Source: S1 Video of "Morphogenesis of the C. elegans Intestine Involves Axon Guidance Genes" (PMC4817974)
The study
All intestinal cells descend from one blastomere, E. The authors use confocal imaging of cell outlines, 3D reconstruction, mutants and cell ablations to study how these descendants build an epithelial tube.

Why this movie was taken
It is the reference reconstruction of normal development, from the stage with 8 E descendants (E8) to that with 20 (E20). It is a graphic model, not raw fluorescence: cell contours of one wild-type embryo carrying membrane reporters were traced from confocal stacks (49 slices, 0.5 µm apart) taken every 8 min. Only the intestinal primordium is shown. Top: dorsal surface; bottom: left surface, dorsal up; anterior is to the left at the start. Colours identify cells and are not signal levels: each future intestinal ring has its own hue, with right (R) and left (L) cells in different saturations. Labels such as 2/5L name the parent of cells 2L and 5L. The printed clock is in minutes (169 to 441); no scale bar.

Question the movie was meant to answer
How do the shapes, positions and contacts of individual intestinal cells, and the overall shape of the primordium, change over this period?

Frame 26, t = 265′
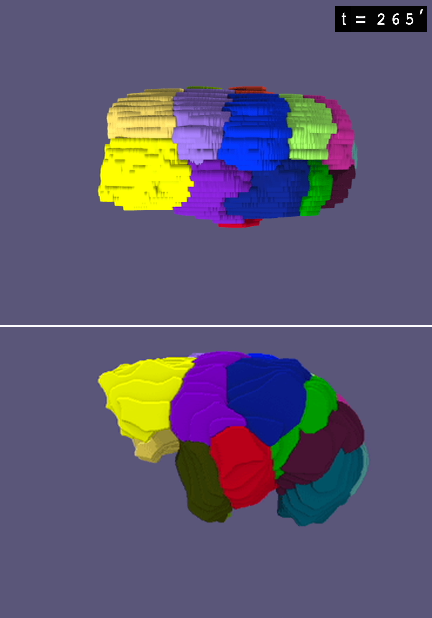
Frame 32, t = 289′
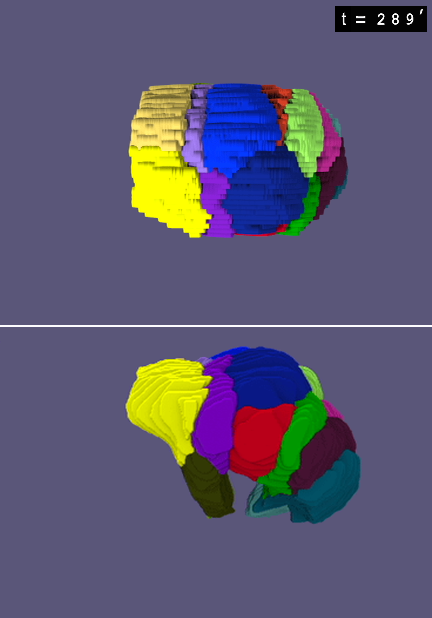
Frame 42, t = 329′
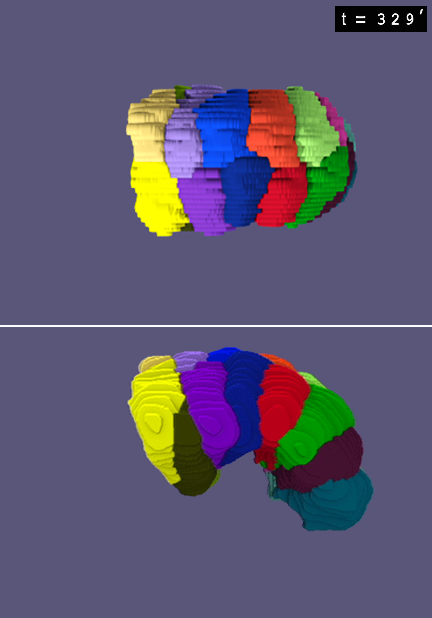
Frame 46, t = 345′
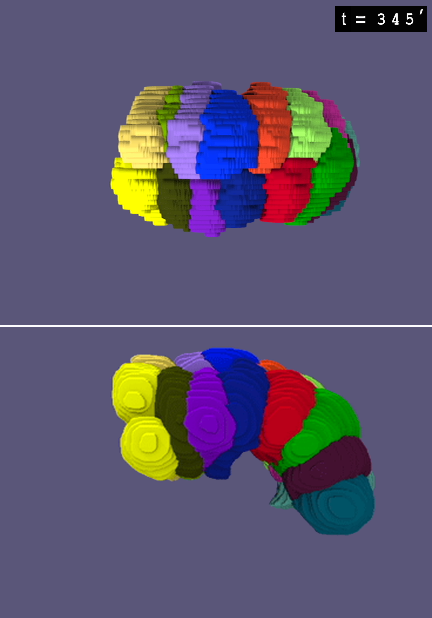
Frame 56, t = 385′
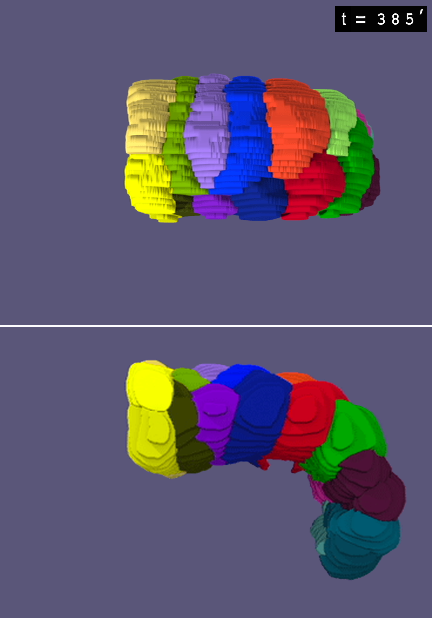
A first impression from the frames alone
Ring 8 precursors extend thin, frayed sheets into the ventral pocket, as if wrapping an untraced cell. Seen: from 273' the edge of 8L facing the pocket is frayed, and 8R shows a thin flap there, at 289' with an open, folded outline. 8R flanges remain at 313' and 353', while the outer face of 8L is smoother. The flaps are much reduced by 361', when 8L has divided. Inference: the pair may be wrapping or being moulded around an unseen cell, such as a germ cell, or actively reaching across the notch. The notes treat the pocket as simple curling and do not explain these sheets.

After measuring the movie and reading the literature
Hind gut cells form thin lips around neighbours
In one traced worm embryo, and more briefly in raw images of one recording, the hindmost pair of gut-precursor cells has hollowed, thin-lipped undersides that look pressed against round neighbouring cells left out of the model; germ cells sit in the pocket in front, but whether they cause the lips is untested.

What is missing comes first: nothing opened labels the cell inside the ventral cup, marks actin in ring 8, or shows ring 8 without germ cells at the right age. The shape is established; its cause is not.

The ring-8 precursors do have hollowed, thin-lipped undersides. In the one reconstructed embryo, lips or flaps are visible at 8 of 8 time points from 273' to 329', with remnants to 361'. 8L is smooth at 241-249' and round again at 345'. The visible 8L patch loses solidity, from about 0.91 to 0.70-0.84, and spike area rises from 0.04-0.05 to 0.13-0.38 at 273-321'. These measures are imperfect: solidity is already lower at 257-265', occlusion contributes, spike area is low at 329', and spikes also appear on rings 1, 2 and 7. Fine fraying is partly section stepping.

Raw fluorescence argues against a pure tracing artefact. In S3 Video a smooth membrane arc with pointed lips appears at 4 of 4 time points from 265' to 289', first on 8L and then on 8R; at 297-313' only an uneven edge remains. Hand-fitted radii are 32-37 px, against 40 px for the 5R arc over the neighbouring pocket; at 273' the two circles nearly touch, so the 8L lip is a wedge between two round spaces. This is one recording. S4 shows no cup, although its plane is poor. A concave ventral edge is already present on the mother cell, 7/8R, at 193-217'.

The pocket in front is occupied. The paper prints G, for germ cell, in it on stills of this reconstruction, and in 4 of 4 ventral sections labelling both, G lies in front of 8R/8L; three of those embryos were operated. Yet in the three sections read closely the ring-8 face towards G is flat or mildly concave, not wrapped. The deep cup in S3 surrounds a second space of unknown content.

I therefore favour moulding between rounded untraced neighbours (0.75), with germ cells as the specific shaper less certain (0.45), and active cupping unlikely (0.10). The germ-cell-ablated embryo has smooth ring-8 cells at 345', as moulding predicts, but normal ring 8 is also rounding then.

The nearest known results are the source itself, with germ cells in the pocket and engulfed by int5, and the 2013 paper in which int2 processes spread along germ cell precursors. The ring-8 lips are not described in the passages or figures opened; Figs 4, 5 and S2 remain unopened. It is a small addition. Ablating P4 and imaging ring 8 at 265-300', with all membranes labelled, would decide.

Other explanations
1. Active wrapping or transient engulfment by int8 (0.10). For: bright lip tip at 265' and arcs of about 150-160 degrees in S3 at 273-281'; int5 partly engulfs germ cells and 1/3R engulfs a dying cell. Against: no closure at any of the time points, lips regress, 0 of 3 sections show a deep wrap of G. Needs actin label; not available.
2. Tracing or section-step artefact only (0.05). For: stepped frayed edges, spikes also on int1 and int7. Against: cups in raw S3 fluorescence and persistence over 8 tracings. The fine fraying, as opposed to the lips, is probably partly this.
3. General spiky edges of interphase intestinal cells, not special to int8 (0.2, overlaps with moulding). For: E8 cells, int1, int2 and int7 also spike, and 7/8R is concave at 193-217'.
4. Reaching across the notch to close the curl (under 0.05). Against: G lies between in 4 of 4 sections.
5. Cup around a dying cell (about 0.05). Nothing labels a corpse beside int8.
6. Compression may contribute. The S4 legend stresses its embryo is uncompressed and it shows no cup; the plane does not allow a fair comparison. Methods describe a mount that avoids compression.
Germ-cell ablation: the one image opened (Fig 9A, P4 ablated, 345') has smooth, round int8. That is what moulding by germ cells predicts, but int8 also rounds near then in the intact reconstruction, so it does not decide.

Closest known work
Nearest: PMC4817974 (source; opened): same cells and movie, G marked in the pocket, int5 engulfment stated. Left as new: the thin-lipped, hollowed int8 underside and its time course, in one reconstruction and one raw recording.
PMC3764189 (opened, passages): int2 processes spread between valve-cell precursors and germ cell precursors. Same: a thin intestinal process at the germ-cell boundary. Differs: int2, anterior side, active intercalation.
PMC9536838 (opened, passages): germ-cell lobes cannibalised by adjacent endoderm, citing Abdu 2016 and Sulston 1983. Same: endoderm enclosing part of germ cells. Differs: later lobes; int8 not named in passages read.
PMC7721714 (abstract only): embryo shape atlas, not checked for int8.
PMC3383232 (id from memory, intended as the hitchhiking paper): not available.

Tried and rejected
Opening-based thinness over the filled silhouette (about 900 px throughout) was swamped by the panel border line. Nearest-cell attribution gave that border to int3, so int3 values are discarded. Int8 pit area (0.67-0.74 at 273, 289 and 297') mixes flap shape with the notch itself and drops to 0.14-0.17 at 305-313', so it is not used as support. S4 rejected as a decisive negative control because of its plane. Fig 9A rejected as decisive because of its late time. Circle fits use hand-picked points; ridge snapping worsened residuals.

